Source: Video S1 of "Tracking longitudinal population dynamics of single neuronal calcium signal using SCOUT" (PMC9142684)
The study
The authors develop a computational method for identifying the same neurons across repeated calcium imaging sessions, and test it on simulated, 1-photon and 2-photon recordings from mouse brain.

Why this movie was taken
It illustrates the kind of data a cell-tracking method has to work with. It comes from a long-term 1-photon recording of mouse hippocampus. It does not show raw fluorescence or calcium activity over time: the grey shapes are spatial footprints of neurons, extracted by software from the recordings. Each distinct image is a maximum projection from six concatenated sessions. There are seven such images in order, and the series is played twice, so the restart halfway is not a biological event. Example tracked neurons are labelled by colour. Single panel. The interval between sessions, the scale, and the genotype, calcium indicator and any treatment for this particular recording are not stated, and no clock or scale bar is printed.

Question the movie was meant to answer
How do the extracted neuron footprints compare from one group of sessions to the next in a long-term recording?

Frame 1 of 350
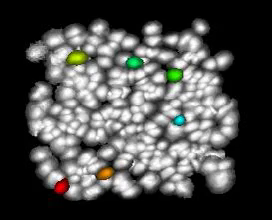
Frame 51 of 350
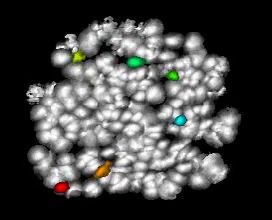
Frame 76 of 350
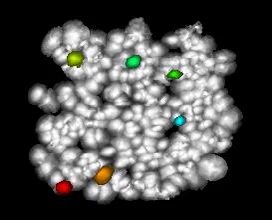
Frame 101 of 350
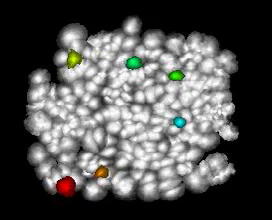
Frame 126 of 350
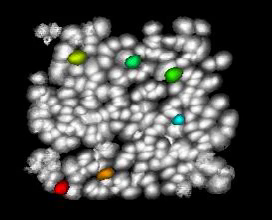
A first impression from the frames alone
The detected population returns close to its first layout in the sixth group instead of drifting steadily away. Seen: frames 1 and 126 share marginal neurons (the separate ovals along the upper edge, the one on the upper-right edge, the broad lower-right cluster). They also share the tilted oval shape of the upper-left labelled neuron, the larger upper-right labelled outline, and nearly the same labelled-cell positions. The earlier count found about 63% of footprint centres coincide, against about 30% between groups five and six. Established: the active CA1 subset usually overlaps less with elapsed time, so order alone predicts the opposite. Inference: the recording may switch between states rather than drift. The cause could be a focal plane revisited, a repeated behavioural context that recruits the same ensemble, or groups not in chronological order. Because cell shapes return as well as cell membership, optics or extraction are more likely than ensemble recall alone.

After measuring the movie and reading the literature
Sixth session group's cell map resembles the first
In seven successive maps of detected mouse hippocampal cells, the sixth map resembles the first more than any other pair of maps does, but the movie cannot show whether the cells, the focus, the software or the ordering caused this.

The deciding tests cannot be run: there are no raw images, dates, focus logs or behaviour, and only one recording. What follows separates what is seen from what is guessed.

Seen: the movie holds seven maps of software-extracted hippocampal cells, each pooling six sessions, played twice. Of 21 pairs, maps 1 and 6 are the most alike. They share 103 of 189 cell centres within two pixels (54.5%), against 41.8% for the next pair, 24.2% for maps 5 and 6, and about 7% by chance. The pair is first in 12 of 12 detection settings and in 99.1% of spatial resamples of image correlation. The first reader's figures are reproduced at 2.5 pixels: 63% and 32%.

The return is partial. Outline overlap is best for this pair in three of six labelled cells, second in one, and unremarkable in two. The pair is first in two of four quadrants. A model of overall map quality under-predicts it by 4 to 9 residual deviations, but under-predicts maps 4 and 5 by a similar amount on three of four measures, so 1-6 is not unique.

Switching between two states is not supported. Maps 3-5 do not form a second cluster, and map 2 bridges the groups. Steady drift is neither detected nor excluded by seven maps.

Untested, inferred: similar detection conditions are the likeliest cause, at about even odds. Maps with similar crowding resemble one another (r = 0.77, p = 0.006), though crowding is measured on the same maps, and map 3 has the crowding of 1 and 6 without resembling them strongly. Fine-noise similarity predicts nothing. Shift, stretch and magnification are excluded; focus is not tested. Two arguments I first used fail: the match is not special to the field's edge, and the share of cells exclusive to maps 1 and 6 (25 of 103) is equalled by other pairs.

Shared sessions or display order remain possible, since the Methods describe overlapping batches, but no linear order emerges. Chance spread in one animal is also possible. Recall of an ensemble by context, known in CA1, has no specific support here.

The source describes variability and extraction errors in this movie without measuring them. All eight figures were viewed and the mmc1 text read; none shows this recording's similarities. The nearest opened paper attributes much one-photon field change to axial shift. What remains is a real resemblance in one recording, of low interest until raw images and session logs are examined.

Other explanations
1. Groups not displayed in time order, or 1 and 6 sharing input sessions (about 20%). For: Methods say long-term batches have overlapping portions, which predicts best matches between neighbours; 1-6 are five steps apart. Against: the caption gives no reordering; the best re-ordering fits no better than for shuffled matrices (rho -0.66, p = 0.47); only 0.5% of 1-6 patches are near-identical, though separate extraction of shared data need not give identical patches. Untested directly.
2. Same context recruiting the same ensemble (about 10%, lowered). For: CA1 ensembles can follow context. Against: the apparent excess of exclusive cells disappears once scaled. 25 of 103 shared 1-6 cells (24.3%) occur in at most one other map, but 4-5 and 3-4 each have 25.0%; 1-6 ranks third of 21. No behaviour is given and each map pools six sessions.
3. Chance spread among 21 pairs, or false detections (about 20%, raised). For: one animal, seven maps, unknown natural spread, a second pair (4-5) with a comparable excess. Against: first in 12 of 12 settings and 99.1% of bootstraps, which test measurement, not biology.
4. Switching between two discrete states: not supported. Groups 3-5 are not one cluster (3-4 0.44, 3-5 0.40, 4-5 0.49), and group 2 resembles both 1 (0.60) and 4 (0.53). For it: by correlation and at 3 px the top six pairs are exactly those among 1, 2, 6 and 7; at 2 and 2.5 px pair 2-3 intrudes, so even that cluster depends on the measure.

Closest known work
Nearest: PMC11992088 (CaliAli 2025; passages opened): one-photon field of view changes over weeks; vessel-pattern similarity falls steadily, more slowly with refocusing, suggesting z shift. Same: between-session change in one-photon hippocampal fields. Differs: dentate gyrus, known dates, steady decline. What is left as new is only that one non-neighbouring pair of maps in this recording is the most alike; its cause is unknown.
PMC4749549 (Rubin 2015; passages opened): CA1 active-cell overlap declines with elapsed time and depends on environment (checkerboard). Differs: known dates and contexts.
PMC9065029 (2022; passages opened): context readable although similarity falls with lag; uses rate maps.
PMC8376248 (2021; abstract only): fewer than half of visual cortex neurons active across any two sessions.
Searches did not return a direct test of multiple coexisting CA1 maps; the literature search was limited to the open collection.

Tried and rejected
- Lateral or affine misregistration as the cause: rejected; best shifts are at most 1 px per axis and 1-6 stays first after affine fit.
- Labelled cells or peak settings driving the match: rejected.
- General group quality as a sufficient cause: rejected for 1-6, but the same model also fails for 4-5.
- Margin effect as evidence for tilt: withdrawn.
- Special excess of cells exclusive to 1 and 6: withdrawn; third of 21 as a fraction.
- Fine-noise similarity: does not predict map similarity.
- Steady drift: not detected, not excluded. Lag slope -0.001 per step; 36% of random orders are as negative; -0.009 without 1-6.
- Linear re-ordering: none recoverable (p = 0.47).
- Copied footprints: not found in bulk.

